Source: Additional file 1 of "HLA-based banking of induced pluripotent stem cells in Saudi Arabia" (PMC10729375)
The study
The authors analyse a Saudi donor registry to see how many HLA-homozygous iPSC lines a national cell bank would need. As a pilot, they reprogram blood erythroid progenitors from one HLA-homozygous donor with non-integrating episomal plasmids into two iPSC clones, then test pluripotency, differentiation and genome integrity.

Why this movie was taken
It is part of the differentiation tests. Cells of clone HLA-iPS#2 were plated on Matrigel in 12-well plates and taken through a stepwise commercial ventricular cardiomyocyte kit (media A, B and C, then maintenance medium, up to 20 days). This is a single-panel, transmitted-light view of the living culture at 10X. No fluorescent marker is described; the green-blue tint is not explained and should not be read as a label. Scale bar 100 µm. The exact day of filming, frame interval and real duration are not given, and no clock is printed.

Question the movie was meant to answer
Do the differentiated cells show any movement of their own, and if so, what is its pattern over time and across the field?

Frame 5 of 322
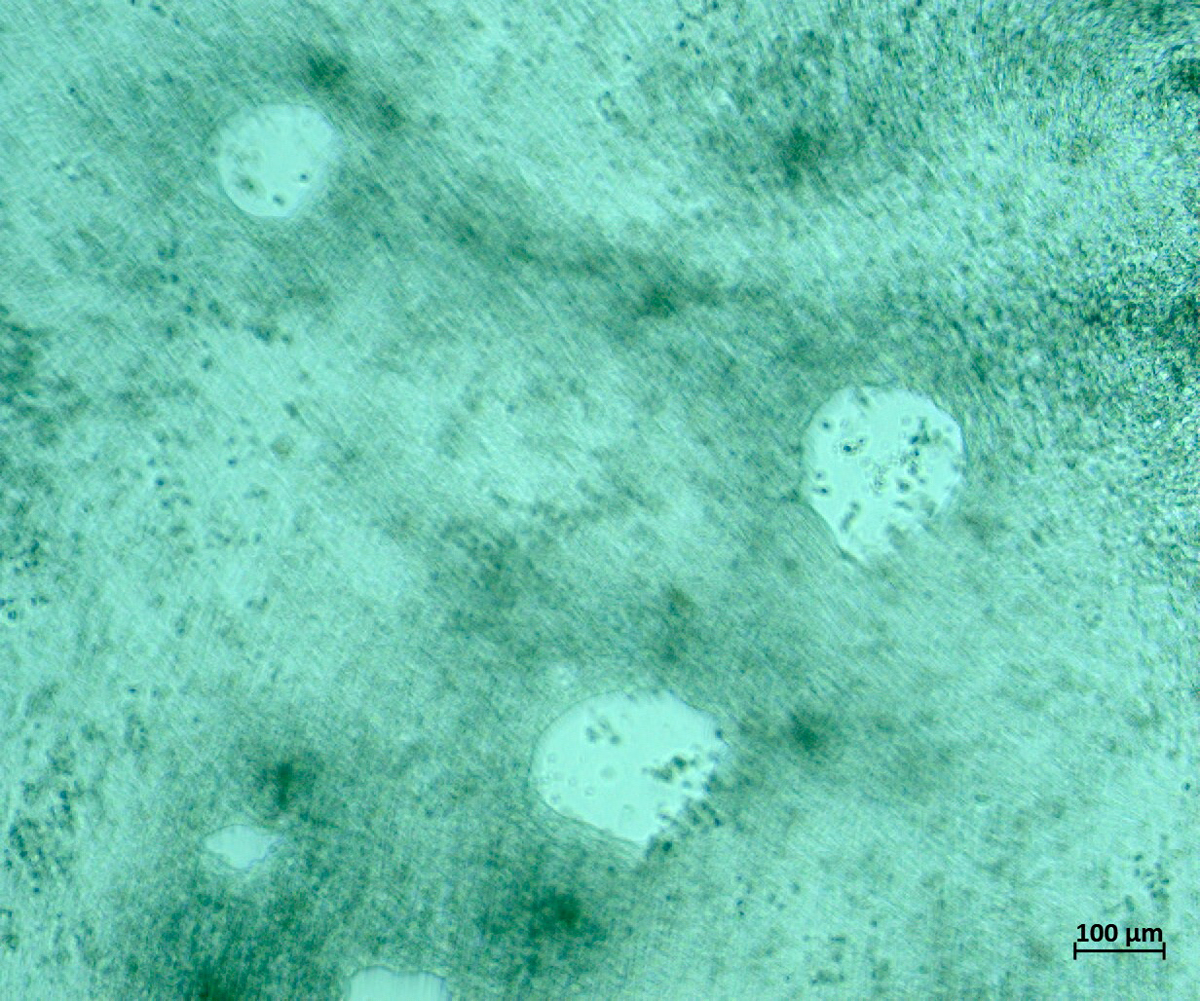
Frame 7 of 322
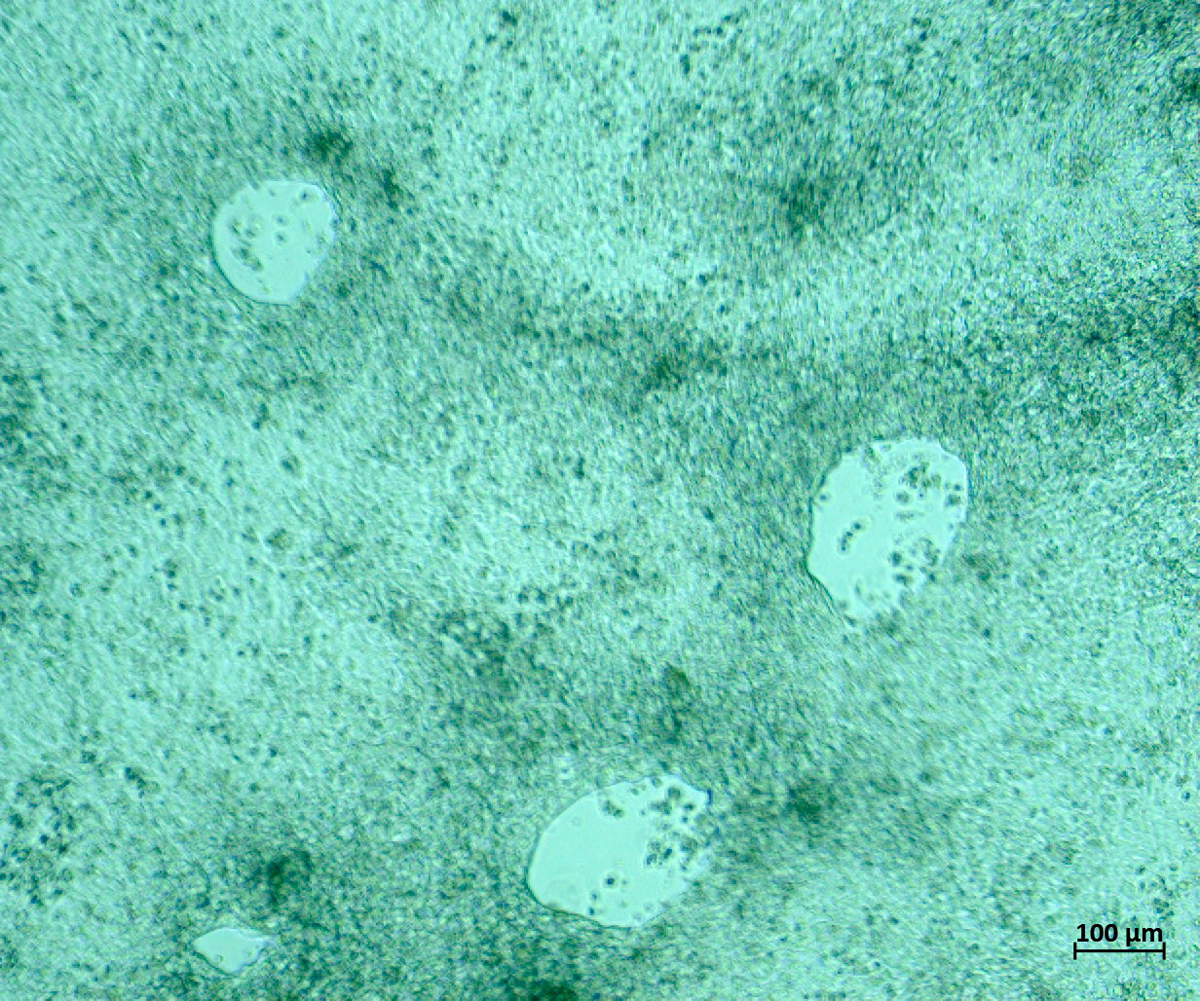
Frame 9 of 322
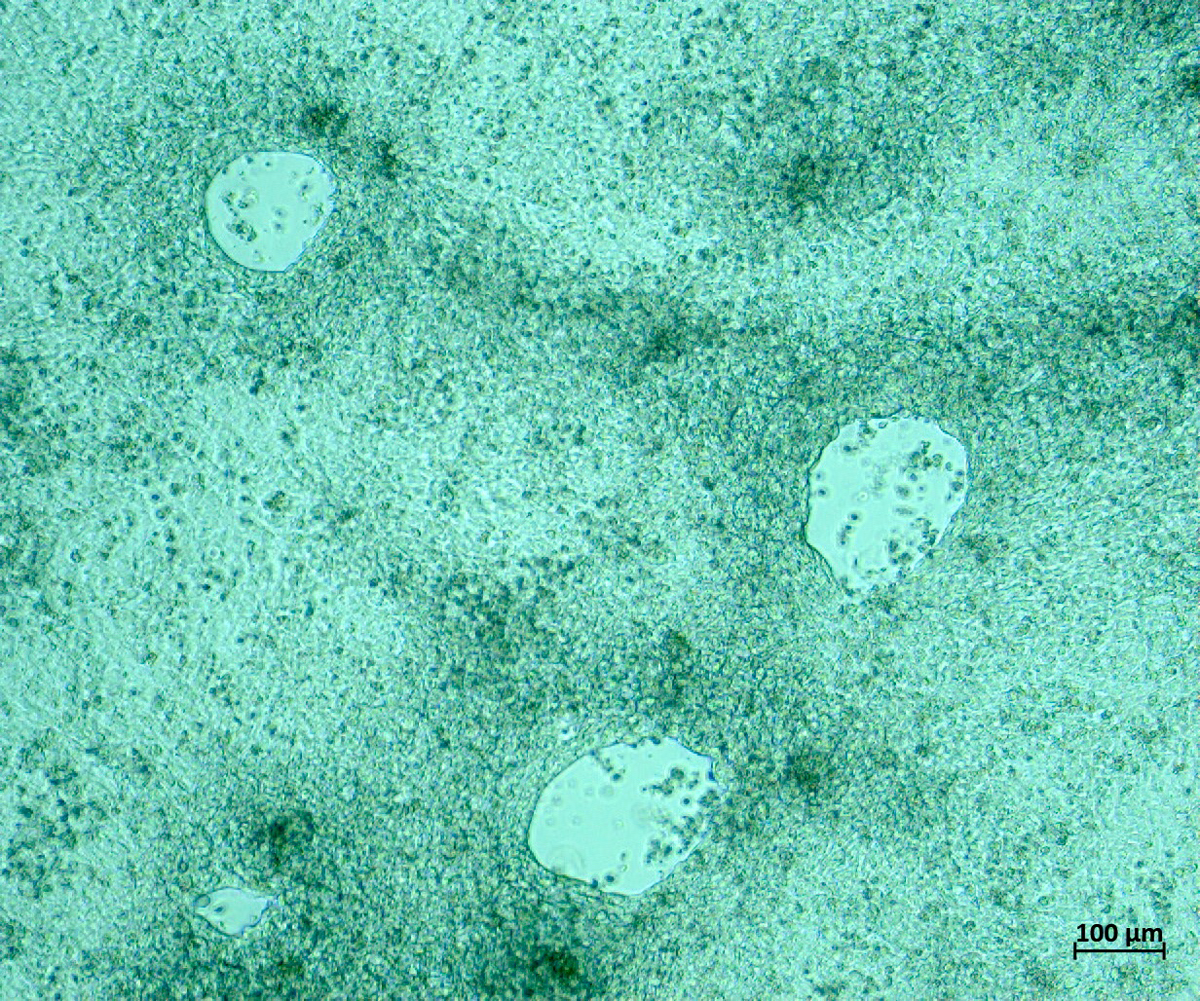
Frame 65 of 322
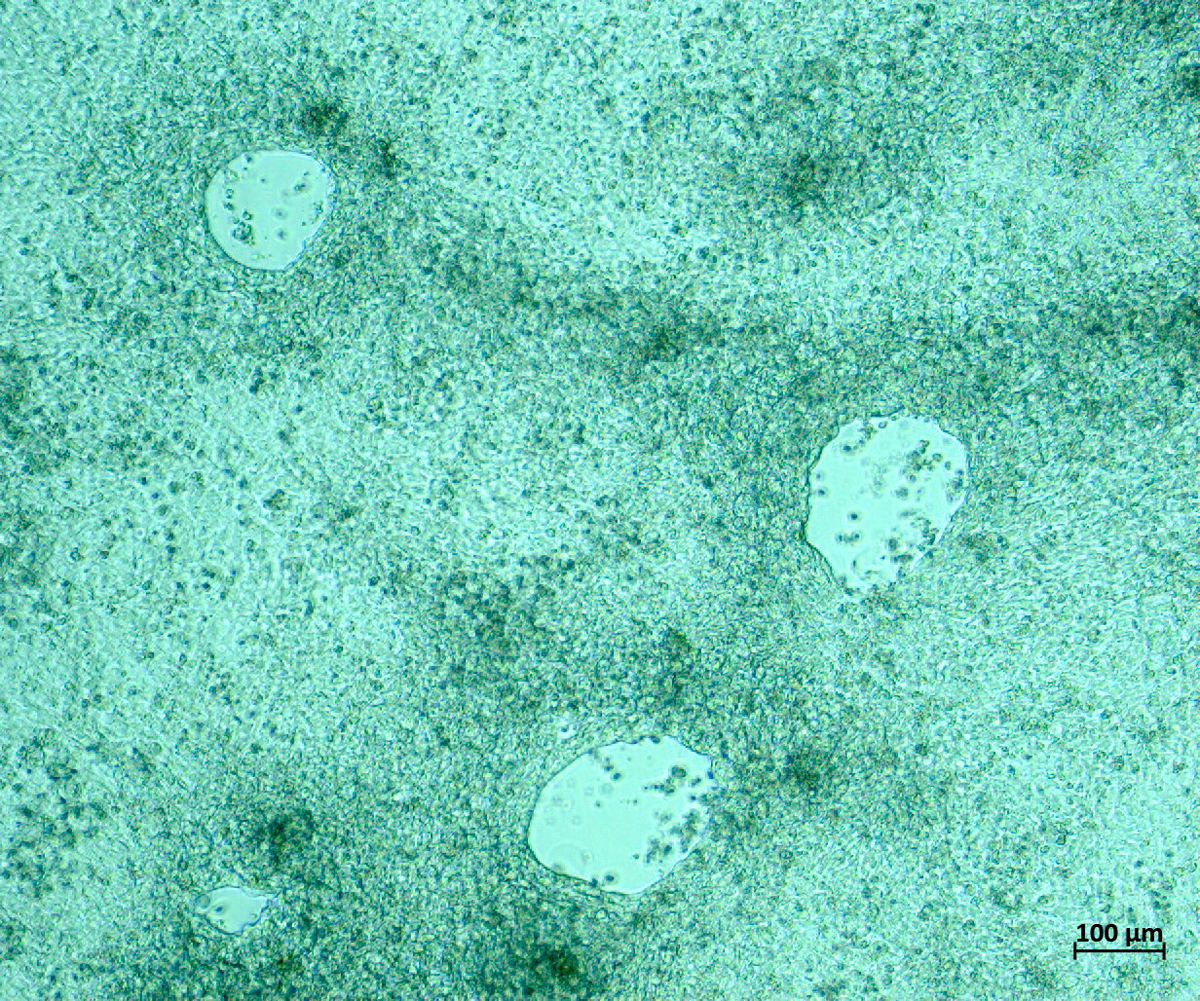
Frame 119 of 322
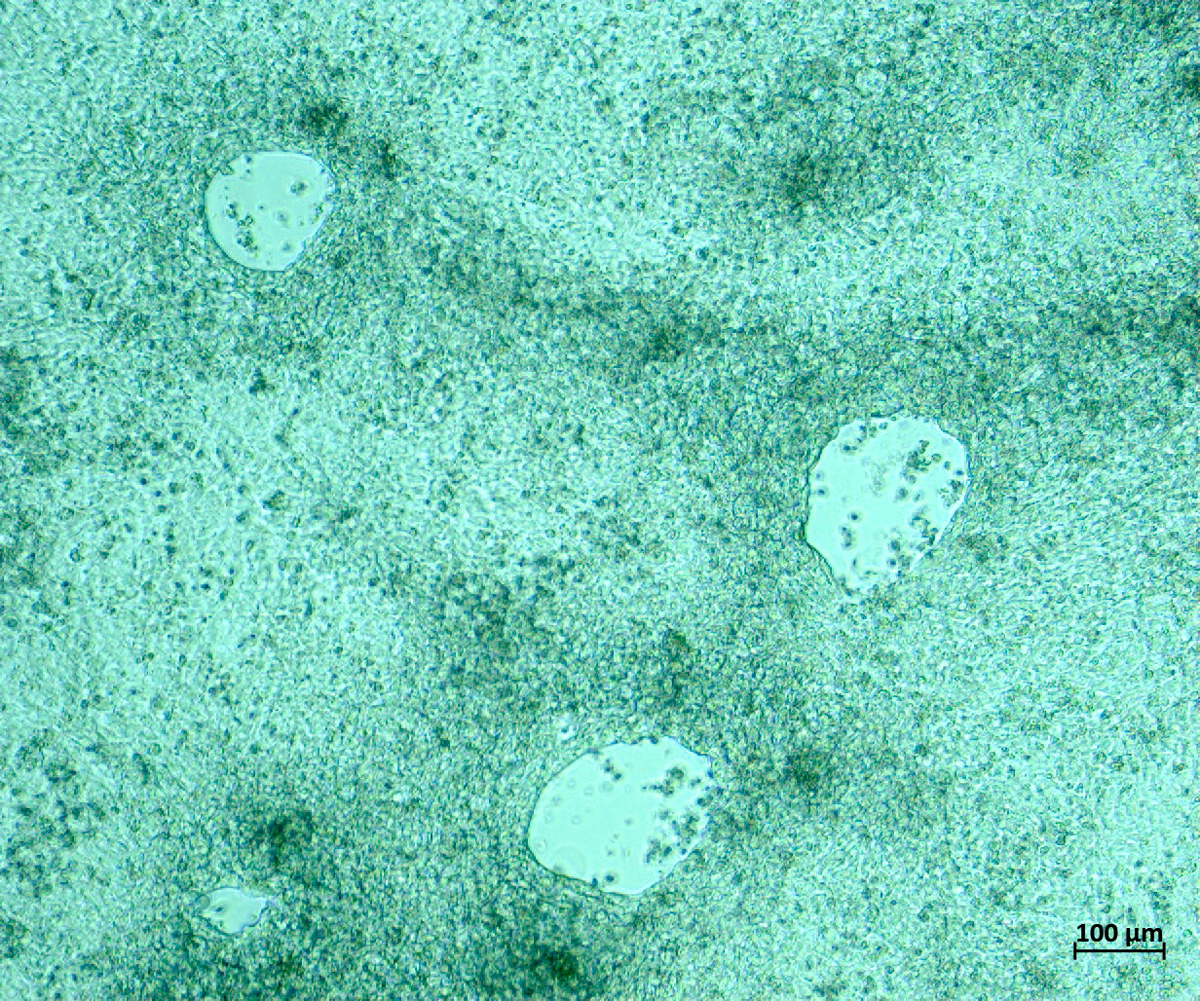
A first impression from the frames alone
The beating sheet appears to slide past stationary bodies even where there is no gap, suggesting weak substrate attachment. Seen: in strongly streaked frames such as 46, 83 and 92, a group of dark bodies at the lower left margin stays crisp while the surrounding sheet is smeared. Bodies inside the large gaps also stay nearly put while rims move tens of micrometres. Inference: these bodies rest on Matrigel below the sheet, or otherwise outside it, so the sheet there is probably loosely attached or partly delaminated and moves like a tethered membrane. That would explain excursions of about 100 µm peak to peak, many cell diameters, with little local shape change. It also means displacement cannot be read as local contractile strength.

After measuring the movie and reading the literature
Beating heart-cell sheet slips past dark bodies
A sheet of lab-grown heart cells swings about 0.1 mm with each beat, while a patch of dark bodies in the same view moves only about a quarter to a half as far and a few others hardly move, which suggests, without proving it, that the sheet is not firmly stuck down there.

What cannot be tested comes first: there is no depth stack, adhesion stain, substrate bead or clock, so neither the depth of the dark bodies nor the attachment of the sheet is shown.

What is seen is a large swing. The lower-left part of the heart-cell sheet moves through about 101 px, or 112 µm, over 39 counted cycles. The motion falls from 52 px at left-centre to 12 px at the right edge, with fitted strains of a few percent.

The first reader took the lower-left patch to be stationary. It is not. All 3 of its sub-clusters follow the sheet, by 0.22-0.48 of its motion depending on cluster and template, and lag by 10-17.5 px. They look crisp in frames 46 and 92 because they move less than the smeared sheet. The gap bodies are mixed. Of 43 picked in frame 1, 20 could be tracked: 7 nearly still, 7 partly coupled, 6 moving mostly with the sheet. Outside the gaps, in an incomplete survey, 7 of 49 clean spots were nearly still, 7 partial and 35 moved with the sheet.

Planted bodies tested the tracker. Slopes below 0.1 cannot be told from zero, so individual still bodies could be dust. Planted clusters at 0.30 returned 0.30-0.32 with at most 1 px of false lag at 4 of 5 sites; the fifth failed. So the partial coupling and lag of the margin patch are unlikely to be tracking errors. Two of 4 patch spots in the automatic survey disagree, at 0.82 and 1.10, perhaps because its reference window overlapped the patch.

The best explanation, about 65%, is that the sheet is loosely held or partly detached in parts of this field. The main rival is an upper layer shearing over a bonded lower layer; the clear gaps argue against it but do not test it under unbroken sheet. That displacement is not local contractile strength is a supported inference.

The paper reports spontaneous contraction by day 15 and 'synchronous beating'; the passages read and the figure of this experiment do not report slip or detachment. Detachment of hiPSC cardiac sheets is known (PMC9712013), and attachment is known to alter contraction (PMC9299844). What remains new is small: measured partial coupling and lag, in one field of one movie.

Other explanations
1) Bonded lower cell layer with an upper layer shearing over it: would give partial slopes and lag with no detachment. Against: gaps look clear. Under unbroken sheet it cannot be excluded. About 0.2.
2) Dust on camera or optics: possible for any single still body, because slopes <0.1 cannot be told from zero. It cannot explain the margin patch or gap bodies with slopes of 0.2 or more, which move with the beat. About 0.05 for the slip as a whole; unresolved for individual still bodies.
3) Bodies in medium above the sheet: they should be carried with it if close (established fluid mechanics, no clock to calculate). Partial motion with lag is also what a body some way above the sheet could show, so not excluded. About 0.1.
4) Bonded sheet on soft deforming Matrigel: neighbouring bodies should follow fully; 14 of 20 in gaps do not. About 0.05.
5) Stage or camera motion: would move everything alike; excluded as main cause.

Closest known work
Nearest: PMC9712013 (opened in passages): hiPSC cardiac sheets detach severely on Synthemax, vitronectin or laminin, mainly at high differentiation efficiency; on Matrigel, higher CHIR doses often give 'looser sheets'. Same: sheets come loose during differentiation. Differs: reports detachment and yield; no slip past bodies in the passages read.
PMC9299844 (opened in passages): monolayers deliberately detached from thermosensitive dishes; attachment changes contraction pattern and the freed sheet shrinks. Same: motion depends on attachment. Differs: deliberate detachment.
PMC7511828 (opened in passages): motion vectors in hiPSC-CM sheets; a central region 'may be passively stretched'. Same: motion is not simply local contraction.
PMC3357596 (abstract opening only): beads in gels beneath cardiomyocytes, the missing kind of test.
Left as new: only the measured partial coupling and lag of bodies beside a beating sheet, in one field.

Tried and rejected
The idea that the margin patch is stationary: rejected. My earlier use of slopes of 0.02-0.09 to rule dust in or out: withdrawn, since planted spots show errors up to about 0.08. Fixed templates over all frames failed in rest frames. In checks several tracks hit the search limit or jumped branches and are not used. A check returned nothing. A check, a planted control, failed from too wide a search and was replaced by a check. The automatic spot survey is incomplete and its patch spots conflict. Lag was not tested in gap bodies. Depth by focus was not measured.

